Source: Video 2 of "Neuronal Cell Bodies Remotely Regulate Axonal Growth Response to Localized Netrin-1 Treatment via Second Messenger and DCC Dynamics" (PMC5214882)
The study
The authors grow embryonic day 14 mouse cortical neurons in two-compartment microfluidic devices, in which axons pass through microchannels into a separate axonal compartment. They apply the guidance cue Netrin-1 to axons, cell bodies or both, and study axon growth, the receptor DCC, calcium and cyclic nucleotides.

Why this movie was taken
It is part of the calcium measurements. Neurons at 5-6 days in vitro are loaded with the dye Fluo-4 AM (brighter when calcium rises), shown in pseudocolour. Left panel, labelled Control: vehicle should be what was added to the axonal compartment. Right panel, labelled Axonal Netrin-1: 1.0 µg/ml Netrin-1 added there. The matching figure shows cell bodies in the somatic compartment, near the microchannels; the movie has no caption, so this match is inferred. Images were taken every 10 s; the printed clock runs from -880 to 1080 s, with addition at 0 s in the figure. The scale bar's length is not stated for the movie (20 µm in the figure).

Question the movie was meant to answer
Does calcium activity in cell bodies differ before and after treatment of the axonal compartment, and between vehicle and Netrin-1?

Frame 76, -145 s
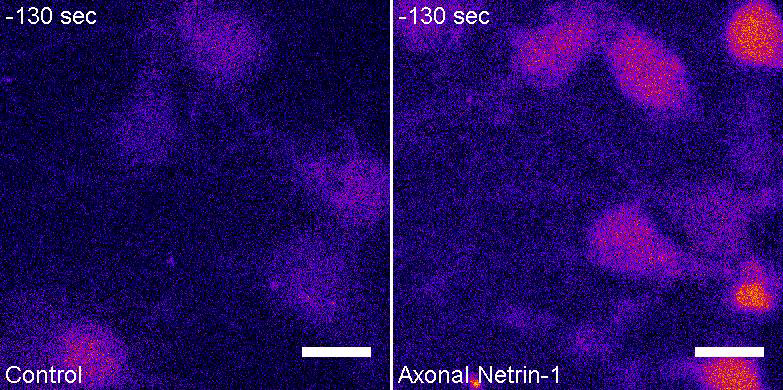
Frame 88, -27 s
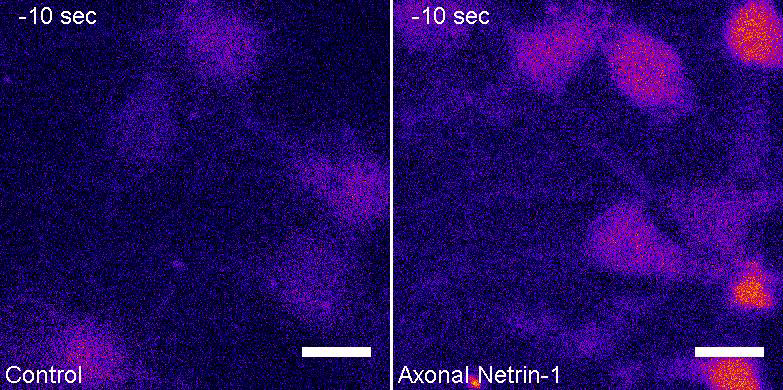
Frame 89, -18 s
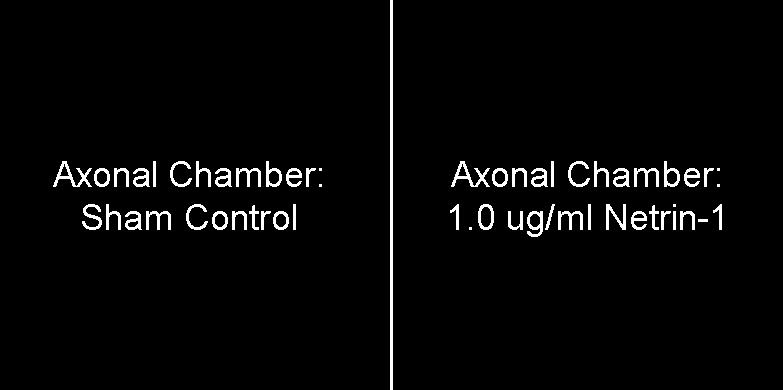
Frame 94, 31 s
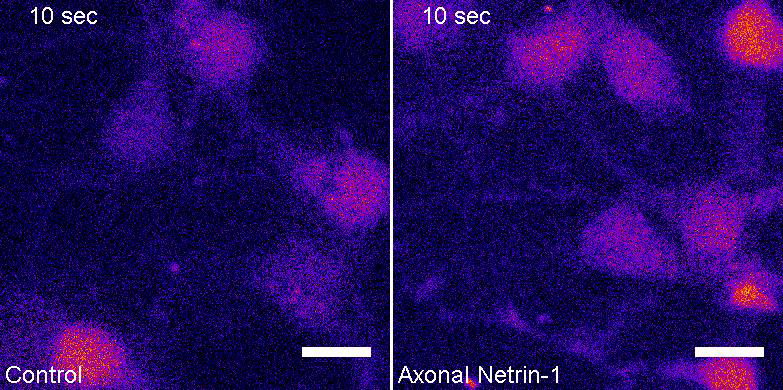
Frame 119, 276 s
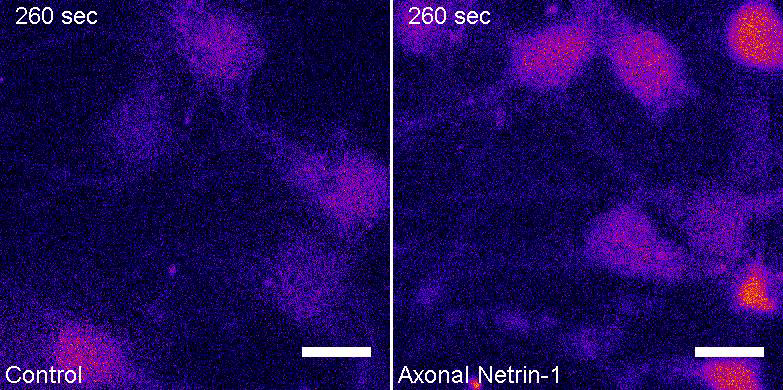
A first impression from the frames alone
A subset of neurons shows spaced, joint calcium rises soon after axonal Netrin-1, then stops. Seen: the broad soma is already bright at 10 s on the printed clock. It flares with the edge soma at 50 s, and again with the rounded neuron at 100-110 and near 160 s, while the middle tapering neuron stays flat. Nearby beaded processes stay similarly sharp. By 220 s the broad soma is dim. If 10 s is the first event, the spacing is roughly 40-60 s. Known: synaptic bursts can synchronise young cortical cultures. Inference: axonal Netrin-1 could briefly raise excitability of a small connected group, or of one driver cell, before adapting. The 10 s rise is early for a diffusing protein and a control cell also flares, so handling remains a serious rival.

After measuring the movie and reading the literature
Neurons flash together after Netrin-1, as already shown
After Netrin-1 was added to the axonal side, two to four of seven cell bodies in one field brightened together three times within three minutes; the paper's own figure already marks most of this, and all five vehicle-treated cells also brightened when fluid was added.

In the one Netrin-1 field, some cell bodies show a short run of calcium rises. Counted against neighbouring frames, 2 of 7 somas rise at 50 s, 4 of 7 at 100-110 s and 3 of 7 at 160 s; in the vehicle field the counts are 0, 1 and 0 of 5. The broad soma doubles from baseline each time and the edge soma reaches 1.4-1.5 times; the rounded soma joins the last two events. The tapering neuron does not peak with them, though it rises at 80-90 s. By about 190 s the broad soma is near baseline. The first reader described the images well.

Focus was the main technical worry. Both panels shift about 2.5 pixels at addition, so the 10 s rise is the least safe. A template match of nearby processes drops to 0.33 at a true focus jump at 610 s but stays at 0.70-0.81 throughout 10-300 s. Focus proxies still account for over half of the broad soma's fluctuation, although those processes may themselves be active.

Two results count against a Netrin-1 reading. First, 5 of 5 vehicle somas peak at 30-40 s. Second, synchrony is not special to this treatment: the trio correlates at 0.59 after Netrin-1, but vehicle somas reach 0.54 in the same window and other trios reach 0.52 before Netrin-1. What differs between the fields is that the Netrin-1 somas peak again after 50 s. One field per condition cannot separate Netrin-1 from handling or a spontaneous burst, and the tests that could (blockers, sham then Netrin-1, faster imaging) cannot be run here.

The core is already published. Figure 6B shows this culture with arrows on these somas at 10, 50, 100 and 140 s. The text gives a rise from 1 to 30 transients per hour in five minutes, then a fall to 6. FRET Methods, which calcium imaging followed, mention loss of focus on treatment, and Figure S3D shows a flow effect on cAMP in cell bodies. I found no statement about synchrony. One inference follows: the 14 cell bodies plotted for axonal Netrin-1 come from two recordings, so cells that share timing are not fully independent samples.

Synchronised transients in young cortical cultures are ordinary, and mechanically evoked calcium can spread among cortical neurons. Video1 has no calcium signal, so repetition is untested. Verdict: real, essentially in the source paper, cause undecided.

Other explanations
1. Fluid delivery or handling evokes calcium. For: 5 of 5 vehicle somas peak at 30-40 s, the bottom one to about 3x baseline; flow in the somatic chamber changed cyclic-nucleotide signals in cell bodies. Against: vehicle somas show almost no later peaks (1 soma, 100 s), while Netrin somas do; pooled vehicle increase is smaller, about 9 against about 31 per hour by my reading of Figure 6D. About 35%.
2. Focus shift. For: lateral jump at addition in both panels; Methods of the FRET work, whose procedure calcium imaging followed, report short-term loss of focus; proxies explain 58% of the broad soma's changes. Against: template match stays 0.70-0.81 in event frames and falls to 0.33 only at the real focus jump. The processes may be active themselves, so regression may remove real signal. About 10% for the 50-160 s rises, about 50% for the 10 s step.
3. Spontaneous burst by coincidence. For: ordinary in young cortical cultures; the edge soma fired at -390 s; correlated trios exist before treatment. Against: no comparable series of sharp joint events in the preceding 14 min. About 15%.
4. Display or decoding artefact: rejected; neighbouring somas differ in one frame and background does not rise at 50, 110 or 160 s.
Percentages for 1, 3 and Netrin-1 compare main causes; focus is the remainder.

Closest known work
Nearest: PMC5214882 (source, opened): same culture, same flares, same time course. Left over: only that shared timing is not measured there, and my test of it is not specific.
PMC4877528 (opened, selected passages): review; dissociated cortical neurons show spontaneous calcium transients after a few days in vitro, later synchronised. No Netrin-1.
PMC10673841 (opened, selected passages): deforming one cortical neuron evokes calcium plateaus spreading to about a third of neighbours through gap junctions. Bears on handling; differs in direct deformation and plateaus.
PMC3467286 (not opened, abstract listing only): Netrin-1 acts on GnRH neurites in a calcium-dependent manner.
Hong 2000, Nishiyama 2003 and Guan 2007 are known here only as cited by the source. No paper on Netrin-1 and synchrony among somas was found in 8 searches.

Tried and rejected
- Trio synchrony as evidence specific to Netrin-1: rejected. The same best-trio test is positive in the vehicle panel in 3 of 6 windows and for other trios before Netrin-1 in 2 of 3 windows. My first pre-treatment windows (about 0) were favourable; earlier windows reach 0.52.
- Paper-like straight-line baseline with 120% threshold: unreliable on decoded colour, with many false events before treatment in both panels; not used for rates.
- 610 s joint event as a late recurrence: a one-frame focus change.
- Hump at about -810 to -790 s in nearly all Netrin-panel somas: not counted; it includes non-members and falls in a period of large drift.
- A first sharpness score missed the defocused 610 s frame, and the texture components of a check rank it only 4th of 41; template matching finds it clearly and replaces them as the focus test.

